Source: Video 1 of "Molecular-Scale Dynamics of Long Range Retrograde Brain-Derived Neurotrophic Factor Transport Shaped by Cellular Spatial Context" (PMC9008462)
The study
The authors grow dorsal root ganglion neurons from E14 rat embryos in microfluidic devices that separate axons from cell bodies. They add BDNF linked to quantum dots (BDNF-QDs) to the axonal side for 10 min, rinse, and track single dots live at 37°C in different parts of the neuron.

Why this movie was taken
It shows tracking in the axonal compartment, where the BDNF-QDs were added. Greyscale is QD655 fluorescence (single z plane, epifluorescence); axons are not separately labelled. The overlaid coloured line is the computed track, coloured by time (blue early, red late; bar in seconds). Single QDs blink. Axes are in µm, about 24 × 21 µm shown. The clock runs to 118.861 s at frame 2000, about 17 frames/s. The final image probably has a time-blended background, as the methods describe for track displays. The exact time after BDNF-QD addition is not stated.

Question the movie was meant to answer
Does a BDNF-QD in the axonal compartment move over about two minutes and, if so, in what way and how far?

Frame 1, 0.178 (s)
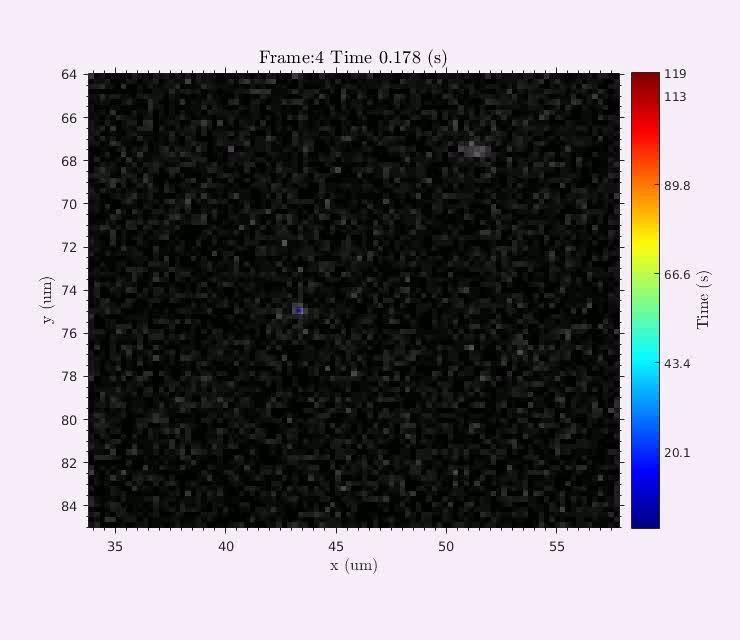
Sensory neurons of the dorsal root ganglion take up BDNF at their distant axons, and this preparation isolates that step. BDNF binds TrkB (and p75NTR) on the axonal membrane. In other work, activated receptor and ligand are internalised together into signalling endosomes, which dynein can carry along microtubules toward the cell body at roughly a micrometre per second, often with pauses. There they support survival and gene expression. Because the microfluidic device kept BDNF-QDs on the axonal side, each dot reports ligand that started at the axon. The movie tests whether such cargo stays put, wanders by diffusion, is confined, or is driven along the axon by motors.

At 0.18 s, one compact QD signal stands just above the noise, and the tracker has only begun to follow it, so neither motion nor direction can be judged yet. Its small size fits one or very few BDNF-QDs, but cannot tell surface-bound ligand from ligand inside an endosome, or from a dot stuck to the substrate. A second, broader signal lies about 11 µm away, perhaps several QDs or one out of focus. The axon itself is unlabelled, so its course could only be inferred from a path the cargo traces.

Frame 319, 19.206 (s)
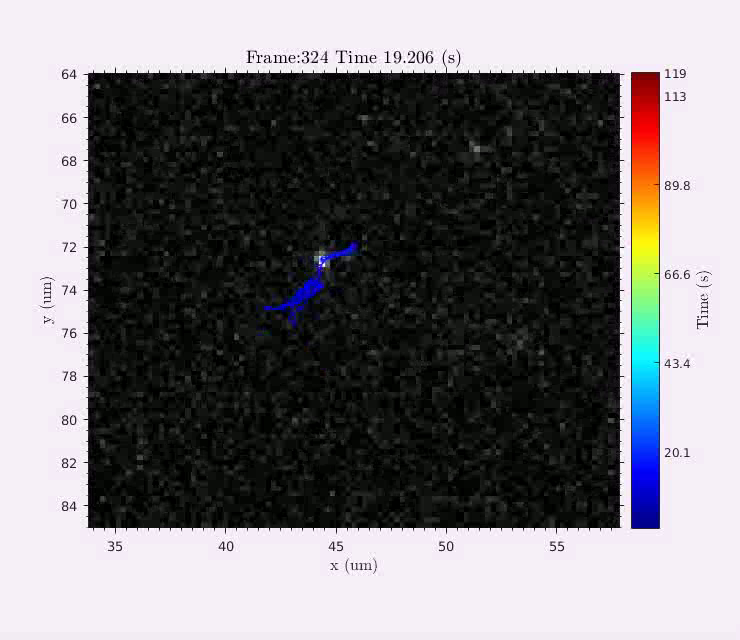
The BDNF cargo is mobile but wanders back and forth, with no sustained run toward either end of the axon. It moves about 1.7 µm one way by 3.4 s, has reversed by 9.7 s, then returns past its starting point, overshoots and is backing up again at 19 s. It has explored roughly 5 µm but lies only about 2.6 µm from its start. The track retraces a narrow, bent path, probably the unlabelled axon or a thin branch, with a broader middle stretch where it also shifts sideways.

This fits BDNF-QD bound to receptor and diffusing in the axonal membrane: over 1–3 s it spreads along its path at about 0.25–0.3 µm²/s, close to the 0.29 µm²/s reported for QD-BDNF on the plasma membrane of other neurons (PMC3986401). An endosome switching between dynein and kinesin is not excluded. Substrate sticking now is, and stage drift is unlikely because the neighbouring signal stays in place. Near-disappearance around 6.4 s fits blinking of a single QD, or brief defocus.

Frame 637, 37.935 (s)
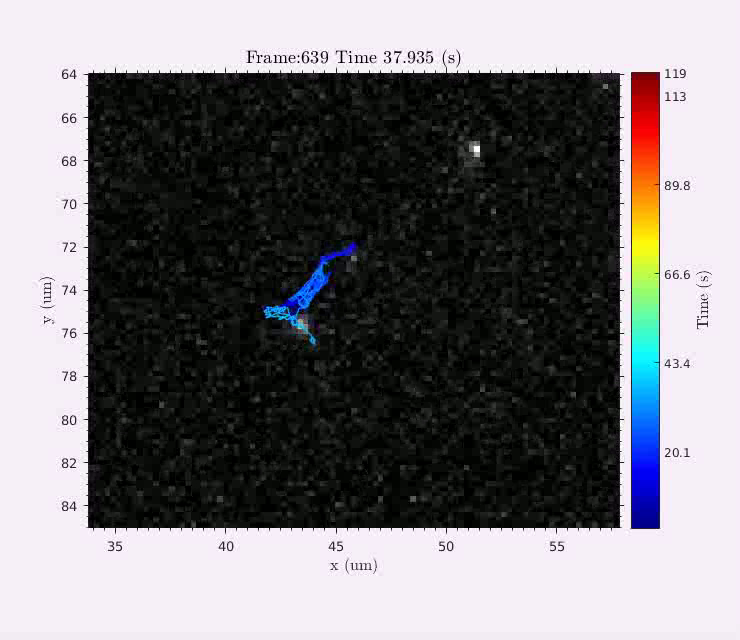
The BDNF cargo continues its back-and-forth exploration and still makes no sustained run. It returns from the far arm into the broad middle stretch, shuttles there from about 22 to 32 s, then moves into a side arm and the opposite end of the path. By 37.9 s it is only about 1 µm from its start, and the explored region is still roughly 5 µm long.

The path now forks near its end, so the single bent path inferred earlier is incomplete. It may reflect an axon branch point, crossing axons or a small growth cone. Sideways zigzags of about 0.7 µm would suit receptor-bound ligand diffusing over the axon surface, though poor localisation of a dim dot adds to them. Free diffusion at the earlier rate would typically have covered only about 6 µm by now, so confinement cannot yet be inferred.

The dot dims repeatedly around 28–32 s but shines clearly near 29.5 s and again by 32.6 s, each time on the path, as a blinking single QD should. From about 32 s a faint spot also sits still near the tip of the far arm, and another BDNF-QD shows briefly several micrometres beyond the near end at 36–37 s. The neighbouring signal brightens in place, probably by blinking or refocusing.

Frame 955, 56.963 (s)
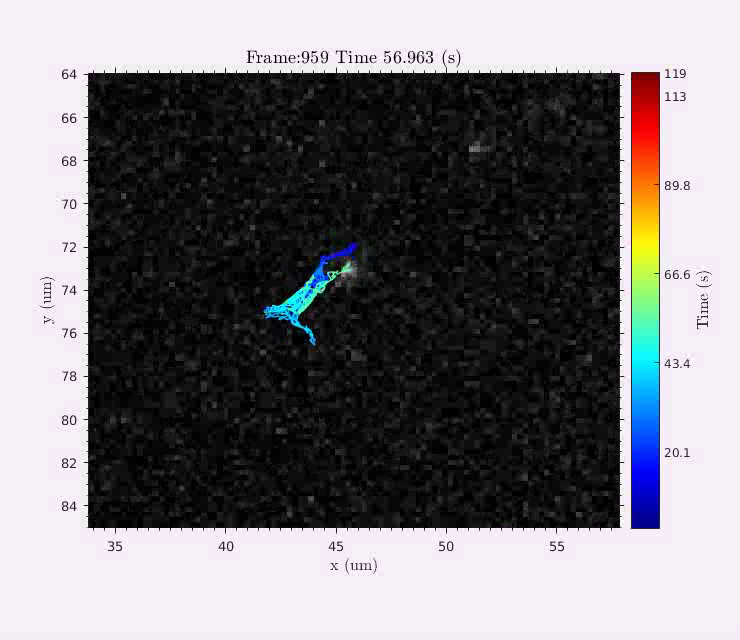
The BDNF cargo remains mobile but still does not leave its roughly 5 µm stretch of axon. It backs out of the side arm to the near end by about 41 s, spends roughly 44–54 s going to and fro in the broad middle stretch, then moves about 2 µm to the opposite end by 57 s. This last move is too short, and follows too many reversals, to count as sustained dynein transport.

The new excursion runs beside the earlier far arm, about 1 µm from it, so the cargo probably explores the width of an axon or a flattened growth cone, although the unlabelled process could itself have shifted. At the rate measured earlier, free diffusion would typically have covered about one and a half times this range by now. That makes confinement more likely, perhaps by membrane barriers or a local membrane domain, but chance is not excluded.

The dot blinks from 44 to 54 s but shines clearly beside the path several times between 48 and 53 s, so its wandering there is probably real. A faint, nearly stationary spot had lain within about 0.7 µm of the endpoint since 32 s, so a switch of identity at the tip remains possible.

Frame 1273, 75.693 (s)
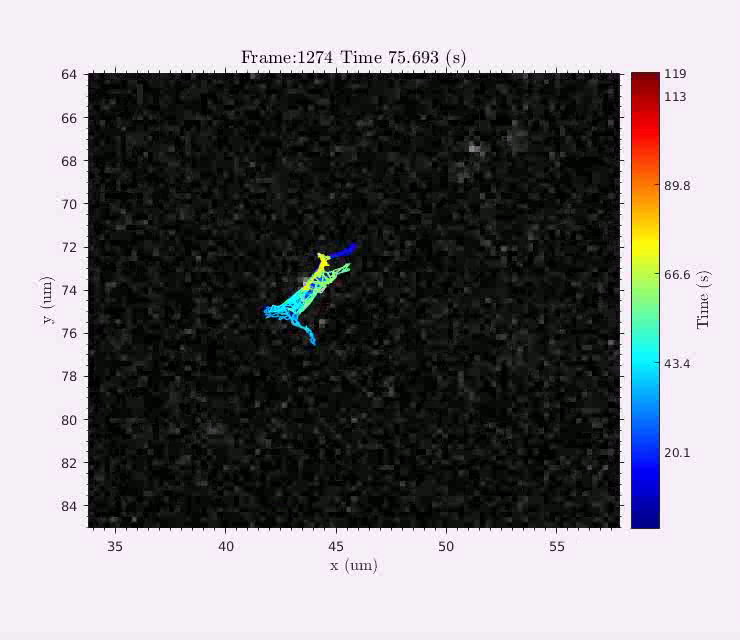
The BDNF cargo now alternates wandering with a temporary stop. It leaves the side-by-side arm by about 60 s, reaches the bend at the base of the first far arm by about 65 s, and stays within about half a micrometre there until at least 73 s. By 76 s it has slipped roughly 1.5 µm back into the middle stretch. Free diffusion at the earlier rate would typically have carried it about 2 µm in that time, and the dot stays bright throughout, so something probably held it: a membrane domain, a cytoskeletal tether or an endocytic site. Its release without a directed run argues against dynein having taken over.

The neighbouring signal resolves into three fixed spots 1–2 µm apart, so it is several BDNF-QDs that stay put. Beyond them another BDNF-QD wanders as the tracked cargo does, moving out by roughly 4 µm between about 62 and 70 s and returning by 75 s. All lie roughly in line with the track's long axis, suggesting one unlabelled axon continuing past the explored stretch. If so, the cargo is not limited on that side by the axon simply ending.

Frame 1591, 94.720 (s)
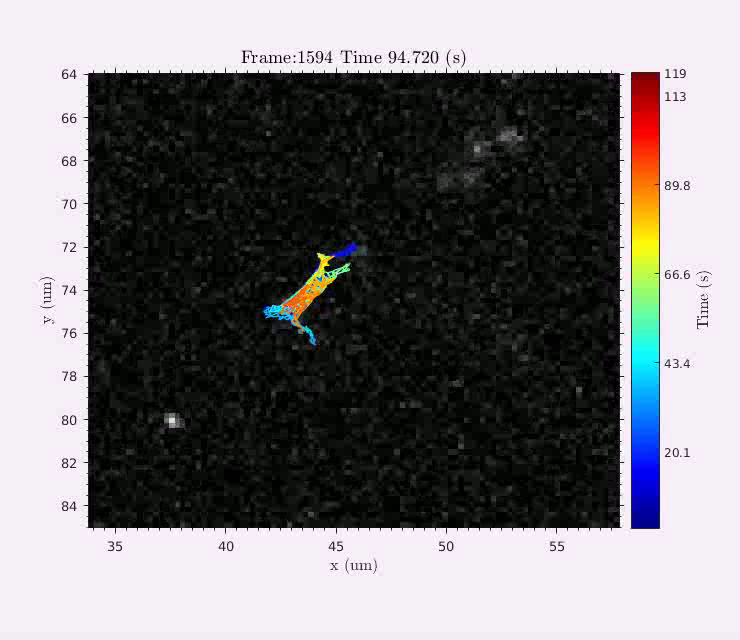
The BDNF cargo keeps diffusing within membrane or axoplasm it has already visited, and no sustained transport has begun. It slips to the near end of the middle stretch by 79 s, then crosses about 2.4 µm in roughly 1 s back to the place where it was held, pauses there for about a second and wanders off again. It is near the stretch's centre at 82–88 s, dips briefly into the base of the side arm near 89 s and is back at the near end by 91 s. The fast crossing could be a short motor run, but free diffusion at the earlier rate sometimes makes such a step. Nearly 20 s of movement adds essentially no new territory. Fewer than about one in twenty freely diffusing cargoes would stay this close for 95 s, which makes confinement more convincing than before. The revisited band is about 1 µm wide, close to the calibre of a thin axon, so receptor-bound ligand probably roams the axon surface, although localisation error widens the band.

Beyond the near end, another BDNF-QD lingers at one spot until about 83 s, shuttles about 2 µm across the axon's line and reaches the line by 94 s, as if leaving a short side process. Such dots beyond both ends suggest that the axon continues, so a local barrier or transient binding probably holds the cargo. The neighbouring group blinks at three fixed positions.

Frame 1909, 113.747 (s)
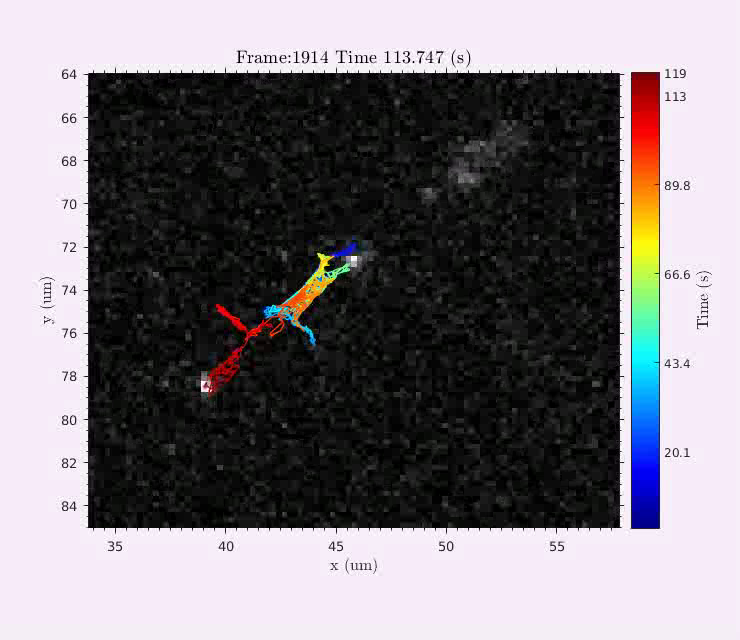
The BDNF cargo escapes the stretch where it had roamed for over 90 s, so the confinement I inferred was temporary or partly chance. It leaves the near end by about 98 s and enters a thin side path nearly 2 µm long by 101 s. It is still at that path's tip at 104 s, has backed out by 107 s, and lies about 3 µm further along the main axis by 110 s. That last step averages 1 µm/s, within dynein's range, but most freely diffusing cargoes would make a step this large at least once in two minutes. The cargo then goes to and fro in a new band up to about 1 µm wide, and so has not begun a sustained run. Diffusing receptor-bound ligand released from a barrier or tether would fit. The side path is probably a branch, filopodium or crossing axon.

The explored length is now about 9 µm, supporting an axon that continues this way. Another BDNF-QD ahead moves within about 1 µm for over ten seconds, then shifts farther away by 111 s. It and the tracked dot shine together at 108 and 111 s, more than 4 µm apart, so the two were not swapped. A bright spot lights up and stays near the tips of the two far arms from about 97.5 s, where a fainter one lay earlier, and keeps the 57 s excursion in doubt.

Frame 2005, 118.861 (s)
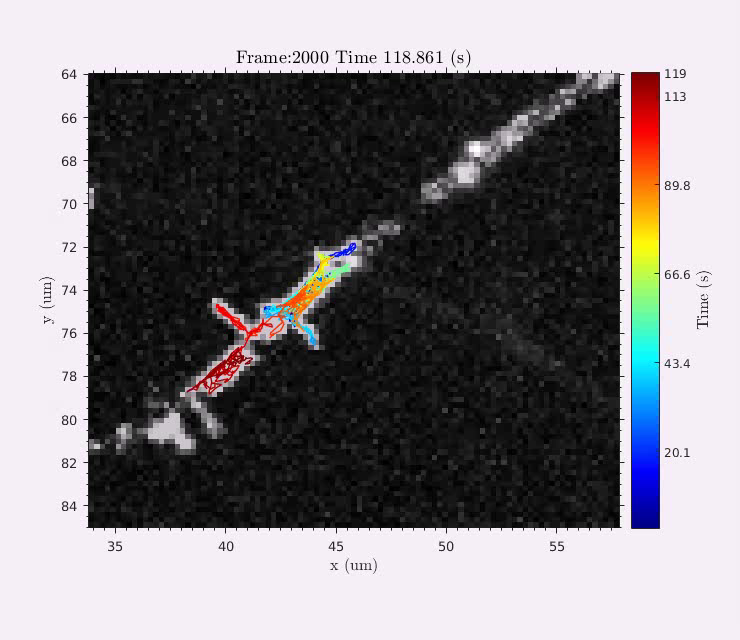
The BDNF cargo ends the recording still diffusing to and fro along an axon, with no sustained motor-driven run. It reaches slightly farther at about 114–115 s, reverses, then lies roughly 2.5 µm back along the new stretch by 118.5 s. Over about two minutes its track spans some 10 µm of axon, about what free diffusion at its measured rate would give, yet it finishes only about 3.4 µm from its start. BDNF bound to mobile surface receptors, sometimes held by barriers or tethers, fits best, but membrane versus endosome remains unproven.

The final image, probably blended over time, shows where BDNF-QDs have been: a nearly continuous line beyond both ends of the track, supporting one long axon with short side processes, probably filopodia or young branches. That weakens my growth-cone suggestion. The sudden brightness is not new uptake. Near the first stretch, one bright BDNF-QD stays put to the end, while another appears in the axon just beyond it and moves about 1.4 µm toward it between 117.3 and 118.5 s. BDNF mobility therefore varies within the same axon.

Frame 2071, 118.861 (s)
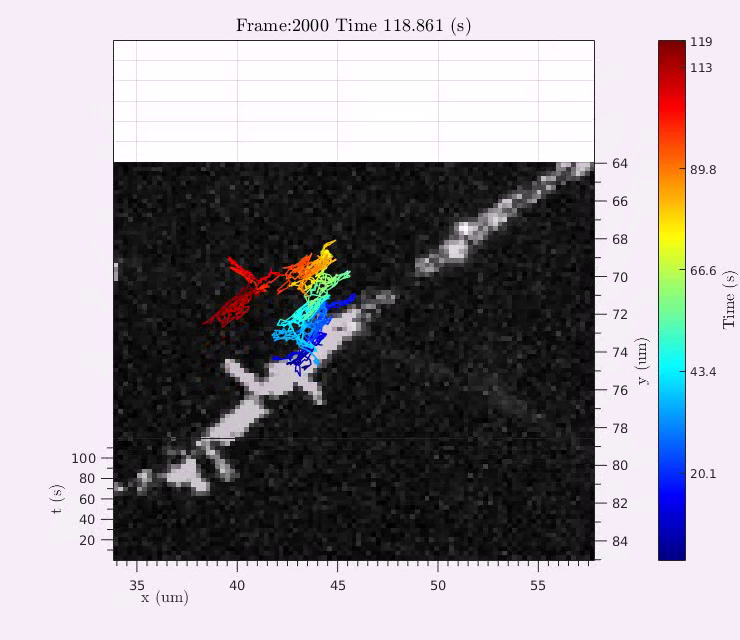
No biological time passes here: the clock stays at 118.861 s while the finished track is tilted so that time rises out of the image plane. The apparent lift of the track away from the axon is therefore not movement of BDNF.

Separating visits in time supports the earlier reading. The BDNF cargo repeatedly sweeps the same few micrometres of axon for over 90 s, then shifts through the side path into a neighbouring stretch and wanders again. Sustained dynein transport would draw a long, steadily slanted line, and none appears. Receptor-bound BDNF diffusing in the axonal membrane, with temporary barriers or tethers, remains the likeliest explanation, though an endosome moving without sustained motor drive would look similar.

I should temper my last note: the brightness beneath the track closely follows the tracked path, so it is not independent proof of side branches. Signal beyond the track, including one short untracked side projection, is better evidence for the axon's course.

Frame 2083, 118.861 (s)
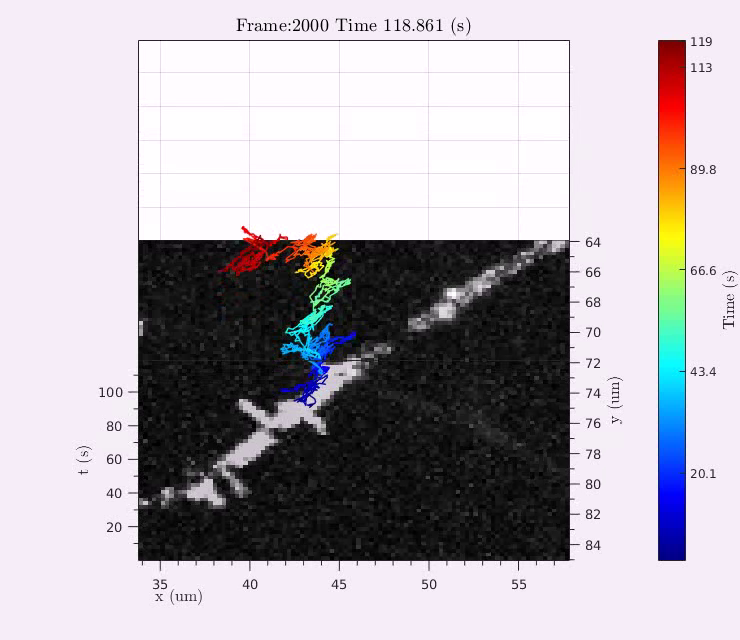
No further BDNF movement is recorded: the clock stays at 118.861 s, and only the viewing tilt increases, spreading the same track out along its time axis.

The separated track shows the cargo roaming mostly within the same 4 µm or so of x for about 95 s, then crossing into a neighbouring stretch, with some backtracking, and not returning before the end. That fits hop-like diffusion, in which receptor-bound BDNF explores one membrane region until it passes a weak barrier or leaves a tether. One crossing cannot establish such compartments. A swap between QDs could mimic it, but the other dots seen at that time were more than 3 µm away, so this is unlikely. No part of the track shows the long, steady slope expected of sustained dynein transport.

A faint line also runs at an angle to the main axon. It glows dimly in the same place throughout the recording, so it is probably a second axon or thin branch with its own weak signal rather than the trace of a brief BDNF-QD visit. The tracked cargo did not travel out along it.

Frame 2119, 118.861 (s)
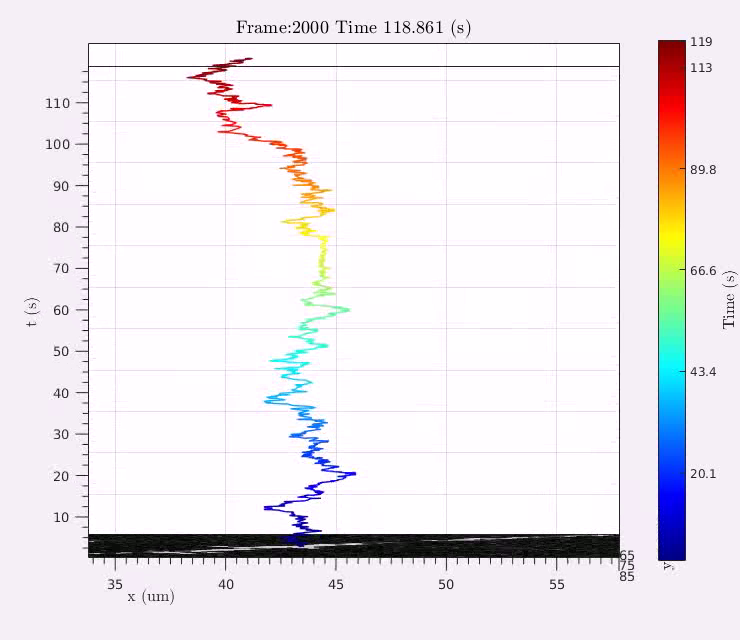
The clock stays at 118.861 s, so no further BDNF movement is recorded. The nearly edge-on view shows the same track as x against time, with times shifted a few seconds by the remaining tilt.

This sharpens the evidence for a temporary stop. From roughly 65 to 75 s the cargo stays within about half a micrometre in x, where diffusion at its measured rate would typically carry it about 2 µm. It was probably tethered or trapped, unless the tracker briefly followed a stationary QD. The small jitter here suggests that many larger zigzags elsewhere are real movement, so I may have given localisation error too much weight, except when the dot was dim.

The cargo's longest passage in x, around 100 s, covers roughly 3–4 µm in about 5 s. A brief motor run could do this, but diffusion could too, and the cargo then reverses. Overall, mobility that switches between wandering and holding, without sustained transport, fits best.

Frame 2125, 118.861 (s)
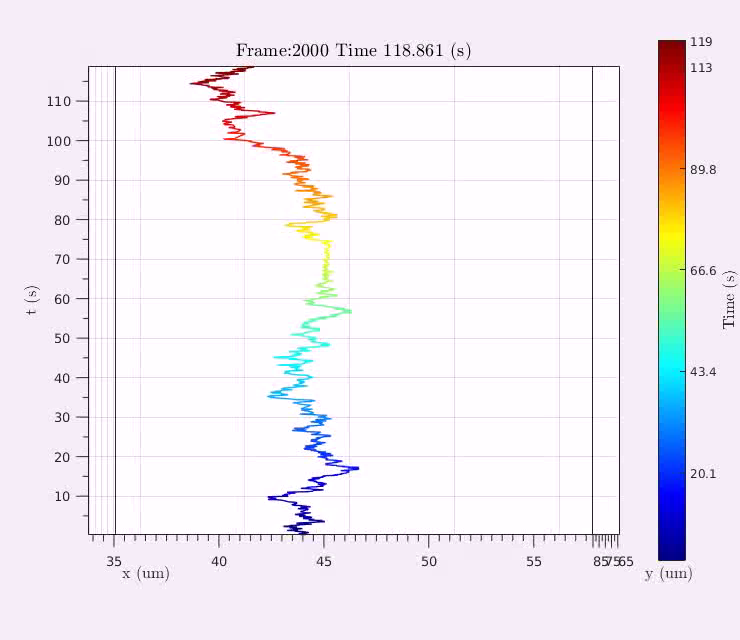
No further BDNF movement is recorded, but time now lines up with its axis, so the cargo's behaviour can be timed more reliably. It wanders until about 64 s, is held almost still in x until about 74 s, then abruptly resumes wandering. That sharp onset and release suggest reversible binding or trapping rather than gradually slowing diffusion, although a swap to a stationary QD is still possible.

The longest passage in x is faster than I said: nearly 3 µm in 3–4 s, from about 97 s. The quickest step comes earlier, near 79 s, when the cargo covers almost 2 µm of x in about 1 s. These speeds are in the range of motors or above it. However, the cargo also travels almost 3 µm the opposite way from about 114 s to the end, and free diffusion at its measured rate should produce such steps in two minutes. Net displacement in x is only 2–3 µm, so diffusing receptor-bound BDNF with transient holding still fits best; brief motor runs remain possible.

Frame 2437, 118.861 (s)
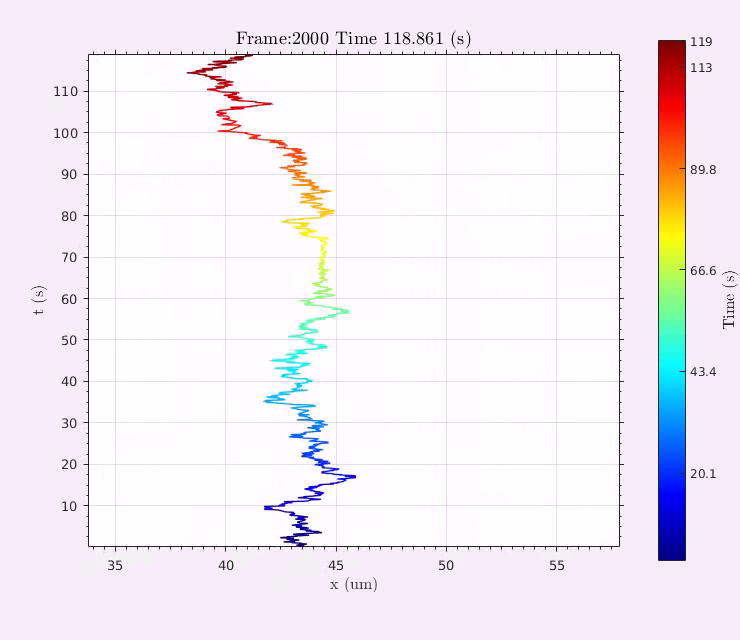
No further BDNF movement is recorded. As the finished track is turned about its time axis, the cargo's motion along the axon separates from its motion across it. Along the axon it ranges over nearly 10 µm with repeated reversals; across it, it mostly keeps to about 1 µm. Brief sideways excursions of about 1.5 µm occur near 34 and 40 s, with a longer one of nearly 2 µm, to the opposite side, at about 100–106 s. This suits diffusion along a thin process with short visits to side processes, although QD swaps remain possible.

The passage near 97 s separates into two parts. The cargo first moves about 2.5 µm along the axon by 99 s, then turns sideways into the side path, where it gains almost nothing along the axon until about 106 s. It drifts back about 1 µm and then steps on by 3 µm in about 3 s. An outward move, a sideways visit and a partial return suit diffusion better than one motor run. The hold around 65–74 s also includes slight sideways drift, so a flexible tether or small membrane domain fits better than rigid immobilisation.

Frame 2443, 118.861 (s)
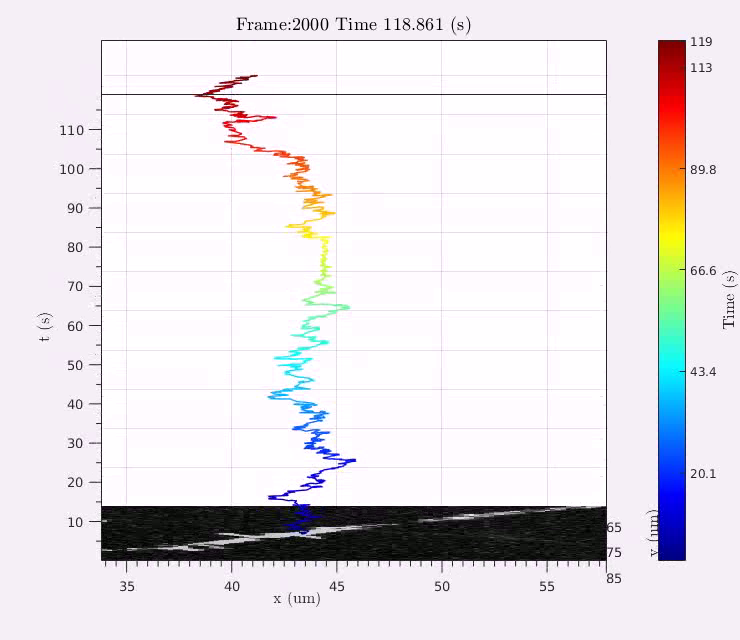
No further BDNF movement is recorded: the clock stays at 118.861 s, and the finished track is tilted back so that the image plane reappears beneath it, which again shifts apparent times by several seconds.

Seeing track and axon together adds a point about confinement. The tracked cargo turned back at nearly the same x, about 45.5–46 µm, near 17 and 57 s, yet QD signal continues along the axon for roughly 2 µm of x beyond that. Another BDNF-QD was moving in that stretch at 117–118.5 s, so no absolute barrier stops all of them there; a leaky barrier, a tether on this particular complex, or chance reversals fit better.

The signal then fades for about 1 µm of x before the neighbouring group, so my "nearly continuous line" has a gap. BDNF-QDs appeared at both of its edges within a few seconds near the end, and the axon itself glows weakly on both sides, so sparse labelling or blinking explains the gap better than a break in the axon.

